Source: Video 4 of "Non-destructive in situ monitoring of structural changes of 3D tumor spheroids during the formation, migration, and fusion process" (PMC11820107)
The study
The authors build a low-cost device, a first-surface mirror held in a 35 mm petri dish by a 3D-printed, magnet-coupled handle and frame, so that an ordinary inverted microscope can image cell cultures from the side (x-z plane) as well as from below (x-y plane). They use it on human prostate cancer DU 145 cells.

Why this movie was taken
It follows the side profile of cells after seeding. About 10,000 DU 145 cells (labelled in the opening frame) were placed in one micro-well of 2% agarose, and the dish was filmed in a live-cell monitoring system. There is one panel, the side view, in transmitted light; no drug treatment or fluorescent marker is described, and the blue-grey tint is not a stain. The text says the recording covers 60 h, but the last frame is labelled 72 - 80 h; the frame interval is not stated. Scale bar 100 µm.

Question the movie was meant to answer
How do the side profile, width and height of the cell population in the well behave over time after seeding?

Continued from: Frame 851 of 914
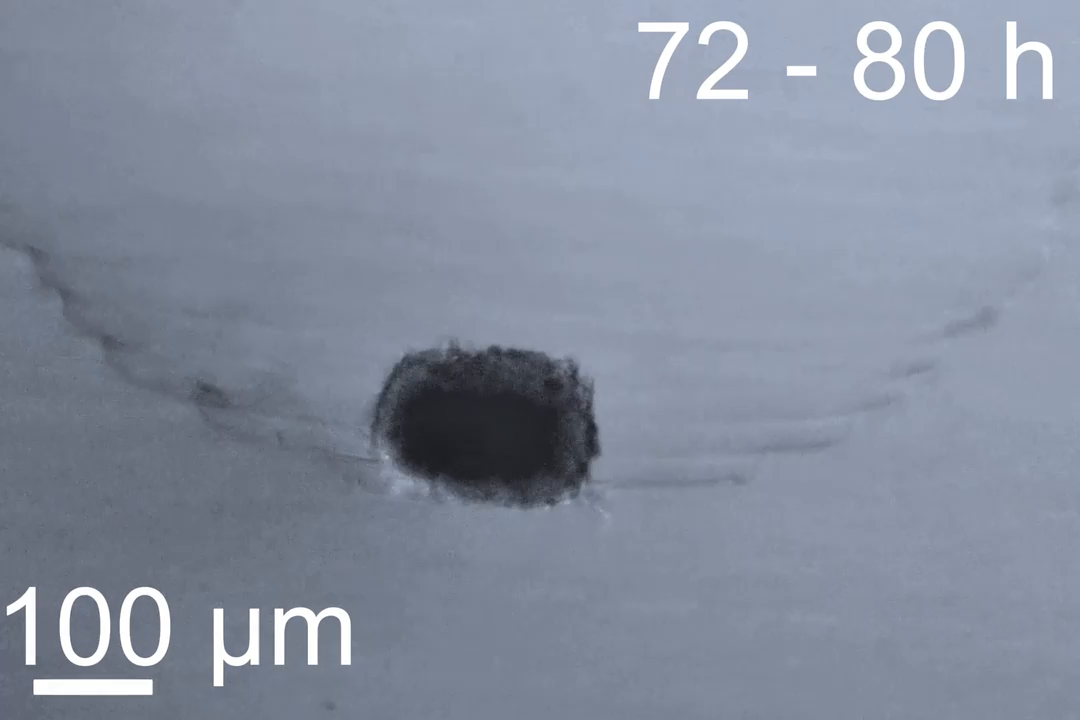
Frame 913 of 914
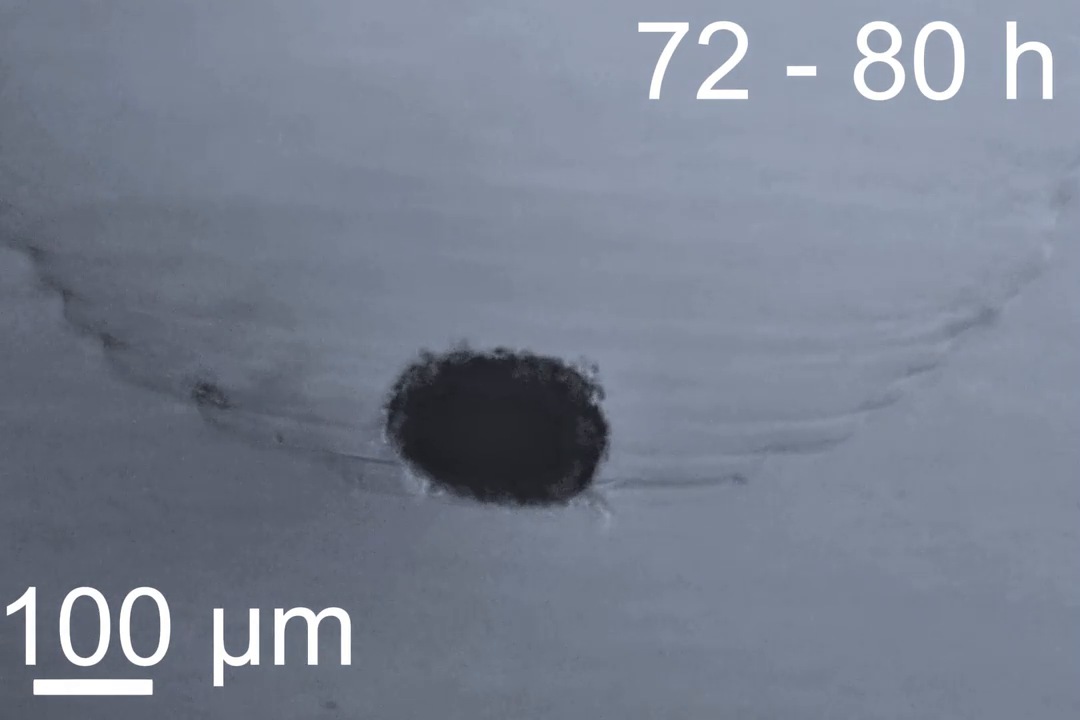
The DU 145 aggregate has stopped narrowing and now shifts slightly as one cohesive body while its corners round off. Both flanks move about 10 µm away from the wall cluster, mostly early, while floor landmarks stay put. Width holds near 190 µm and height near 135-140 µm, so the one-sided tightening of my last note has not continued. Cortical tension probably smooths the block into an oval over weakly gripped agarose, although slight pivoting would look similar.

The dark core gradually fills the outline. Greater tissue depth could contribute, but slow focus or brightness drift is as likely, so neither packing nor necrosis follows. Distinct rounded cells still fringe the crest and far shoulder, and the wall cluster remains stranded.

Overall, the population contracted quickly within 12 h, formed a taller dome by 24-36 h, then slowly became smaller in profile. Net growth never appeared in this view, though division balanced by loss or hidden depth remains possible.

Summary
DU 145 cells on non-adhesive agarose behave as a cohesive tissue: they hold one another, probably through cadherins, and actomyosin tension probably draws them together against little resistance from the floor. In other work, DU 145 spheroids raise E-cadherin compared with flat cultures [PMC6406374]. The cells began as a ragged crescent, about 700 µm across in its main mass and set by the well and gravity. Within 0-12 h, the margins retreated, the edges lifted and the cells formed a block about 260-270 µm wide and 130-150 µm high; small clumps on one side came down the wall and joined it, while a cluster on the other wall stayed behind. During 12-24 h, contraction stalled while surface cells formed outgrowths; one upright column toppled onto the agarose and was partly drawn back. By 24-36 h, the block had become a dome about 170-185 µm high. From 36 to 60 h, the aggregate shifted back and forth as one body and became smaller in profile. It shrank only slightly over 60-72 h, then shifted and narrowed on one side from about 72 h, and ended as an oval about 190 by 135-140 µm. Rounded cells still roughened its surface.

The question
Width fell fast, then slowly: about 680 to 300 µm within roughly the first 3 h of recording and 260-270 µm by 12 h, 270-300 µm with outgrowths at 12-24 h (frame 199), a main body near 240 µm at 24-36 h (frame 409), 220 µm at 48-60 h (frame 663) and 190 µm at the end (frame 913). Height rose from mostly 50-100 µm to 170-185 µm by 24-36 h, then fell to 135-140 µm. The profile therefore rounded, but not into a sphere: it ended about 1.4 times wider than tall. A 7-day-old aggregate from the same cell number, in another recording of this study, is about 1.3 times wider than tall.

The movie answers the side-profile question clearly, but volume only partly. Each 12 h label lasts about 130 frames, so one frame is about 5.5 min if they are evenly spaced, which makes rates approximate. Depth is unseen, focus changes interrupt the record, and the 60 h text conflicts with the 72-80 h label. Five single frames (279, 411, 535, 661 and 791) are out of sequence: each matches images about 12 h later, so they are not events.

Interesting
1. The aggregate shrinks in profile after 24-36 h: width and height both fall, cutting the outline's area by roughly a third. Packing, cell loss or lengthening in depth could explain this. I am confident of the decrease, not its cause. Matched side and bottom views, nuclear counts, and EdU with caspase or membrane-permeability dyes would separate these.

2. Surface cells stay rounded and restless for most of the recording, although some outgrowths rejoin the body. Weak adhesion at the rim is my guess; division, blebbing or extrusion remain possible. The roughness is fairly certain because it is plain wherever the focus is sharp. Live E-cadherin and death reporters, or calcium chelation, would test this.

3. The whole aggregate reverses direction over fixed floor landmarks, mainly at 36-60 h and again near 72 h. Uneven contraction with weak anchorage is plausible, but pivoting or fluid disturbance is not excluded; I am confident of the movement, less so of its cause. Blebbistatin, floor beads and an inert aggregate control would distinguish these.

